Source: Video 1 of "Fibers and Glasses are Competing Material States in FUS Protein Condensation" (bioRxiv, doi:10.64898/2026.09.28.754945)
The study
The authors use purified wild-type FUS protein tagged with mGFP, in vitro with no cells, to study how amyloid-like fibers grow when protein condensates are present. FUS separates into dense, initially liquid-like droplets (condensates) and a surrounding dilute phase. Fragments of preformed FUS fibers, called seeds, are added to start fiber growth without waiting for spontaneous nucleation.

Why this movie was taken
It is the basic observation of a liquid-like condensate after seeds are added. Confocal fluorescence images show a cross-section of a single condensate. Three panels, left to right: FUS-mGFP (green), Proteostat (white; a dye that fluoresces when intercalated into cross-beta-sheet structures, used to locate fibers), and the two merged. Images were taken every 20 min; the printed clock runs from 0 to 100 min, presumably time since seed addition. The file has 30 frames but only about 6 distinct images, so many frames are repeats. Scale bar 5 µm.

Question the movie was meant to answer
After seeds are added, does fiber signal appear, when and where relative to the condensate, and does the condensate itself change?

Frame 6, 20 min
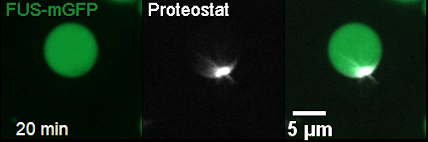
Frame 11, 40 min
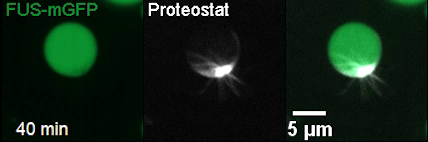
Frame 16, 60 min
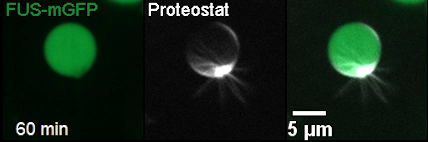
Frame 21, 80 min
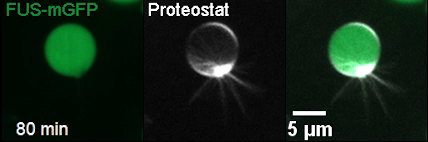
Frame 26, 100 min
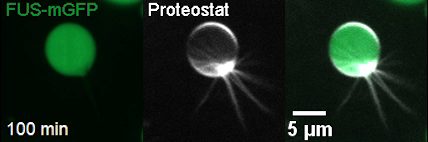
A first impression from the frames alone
Fibers lengthen steadily in the FUS-poor phase while the condensate slowly shrinks. Seen: spikes start at the core and reach about 2-3 µm at 20 min and about 9 µm at 100 min. They show no sign of slowing while the condensate loses roughly 10% of its sectional area. Known: a coexisting condensate can hold the dilute phase near saturation by dissolving as FUS is consumed. Inference: the condensate may act as a reservoir that feeds tips growing outside it, so the liquid need not convert to fiber in place. Alternatives are delivery at the fiber base, travel along the fiber, fibers tilting into the plane, and shrinkage caused by focus drift.

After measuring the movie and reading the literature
Protein fibers lengthen outside droplets that slowly shrink
Fibers of the FUS protein grow outward into the thin surrounding solution while protein droplets slowly dissolve and probably resupply that solution; this is the source paper's main conclusion, and we add only that the one fiber tip that could be followed cleanly advanced at nearly constant speed for two hours.

Not tested: protein concentration at the tips, tip length in 3D, and direct transfer of labelled protein from droplet to fiber. These limit what follows.

A seed on one FUS droplet sprouts fibers into the surrounding solution while the droplet slowly gets smaller. Both parts are seen in movie 1. The droplet loses 9-10% of its sectional area, steadily, with slight edge broadening. The farthest spikes reach about 3 um from the seed at 20 min and 9-10 um at 100 min.

'No sign of slowing' is not confirmed. The apparent advance slows to 80 min and then jumps. In that last step the fan swings about 12-21 degrees and several spikes brighten, so reorientation probably adds to the jump.

Movie 4 gives one clean tip (1 of 1): 0.121 um/min over two hours, with no measurable curvature. A bleached stretch keeps its inner edge and outer end in place while new fiber appears beyond it. That fiber grew at its tip. The condensate edge moved towards the mark, so the mark is fixed relative to the seed, not to the droplet surface. In movie 3 some sectors advance about evenly and another slows, so constant speed is not general.

Outside fibers together with droplet loss are seen in 3 of 5 other movies. Droplets clear of fibers dissolve in movies 2 and 3, while unseeded droplets keep their volume in Fig. 2g. This supports a droplet reservoir feeding fibers through solution, but the feeding itself is inferred. One measurement goes against a simple version: in the 48 h glassy sample (movie 7) surviving droplets fall to 0.44 of their area while displayed fiber signal is flat after the first interval, as Fig. 4b,c also shows. Background brightness in movie 1 cannot help, since its two panels disagree.

The finding is the source paper's own. Its abstract, Fig. 1 (the same images), Fig. 2 and Fig. 4f state dilute-phase tip growth fed indirectly by shrinking droplets. The nearest other paper opened, on hnRNPA1, had already suggested recruitment from the dilute phase or dissolving droplets.

What is left is small: a single-tip speed, and the observation that a stretch described as permanently dark regains most of its Proteostat signal, in step with newly grown fiber. Sideways thickening and dye exchange would look alike, and GFP could not decide. Both rest on one fiber, so the score is low.

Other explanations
(1) Base growth or delivery from the condensate: contradicted by the fixed mark on 1 of 1 fiber; under 5% as the main route. (2) Tilting into the focal plane: does not explain the overall growth, but about 70% likely to contribute to the 80-100 min jump in movie 1 (inference, no z-stack). (3) Shrinkage from focus drift: about 10%; decline is monotonic and its size resembles Fig. 2g (about 0.81 at 100 min), but the edge does broaden slightly. (4) Direct conversion within contacted condensates: real (shell and inner fibers seen) but small overall; the paper's upper estimate is about 4% of the total. For this one seeded condensate the split is untested. (5) Shrinkage without seeds: control is flat but noisy in Fig. 2g, while the text admits a small degree of shrinking. (6) Condensate loss not feeding fibers, about 15-20%: movie 7 and Fig. 4b,c.

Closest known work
Nearest: the source preprint 10.64898/2026.09.28.754945 (opened): same finding with decisive tests; it lacks only a single-tip speed. Nearest other paper: PMC10533390 (opened, passages; hnRNPA1 LCD): starbursts grow from the condensate rim, and fibrils are said to recruit monomer from the dilute phase or dissolving droplets; different protein, no bleach-mark test in passages read. PMC10431715 (opened, passages; alpha-synuclein): condensates as a reservoir for seeded fibrils, but by conversion inside, in cells. PMC13452493 (opened, passages; review): aggregation inhibited in bulk, promoted at the interface. Not opened: PMC11288893 and PMC13684751 (listings only). Das et al., Molecular Cell 2025 (source ref. 25): not found by search; known only from the source's description. Left as new: a tip speed and Proteostat recovery of the bleached stretch, each from one fiber.

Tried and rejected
Dilute-phase GFP in movie 1: the green and merged panels disagree. Single-spike tracking in movie 1: identities uncertain after the fan swings. GFP recovery in the bleached stretch: inconclusive. Movie 5 condensate matching: 34 matched at the start, 4 by about 60-80 min and 0-1 afterwards because of merging; not used. Movie 7 matching worked, but its flat Proteostat counts against a simple reservoir. Movie 3 reach by sector: about steady in some (9.9 to 22.2 um in 70 min), slowing in another (steps 3.6, 2.1, 1.4, 1.6, 3.4, 0.5, 0.9 um), lost in one; it mixes fibers and nears the field edge, so it does not establish constant speed.

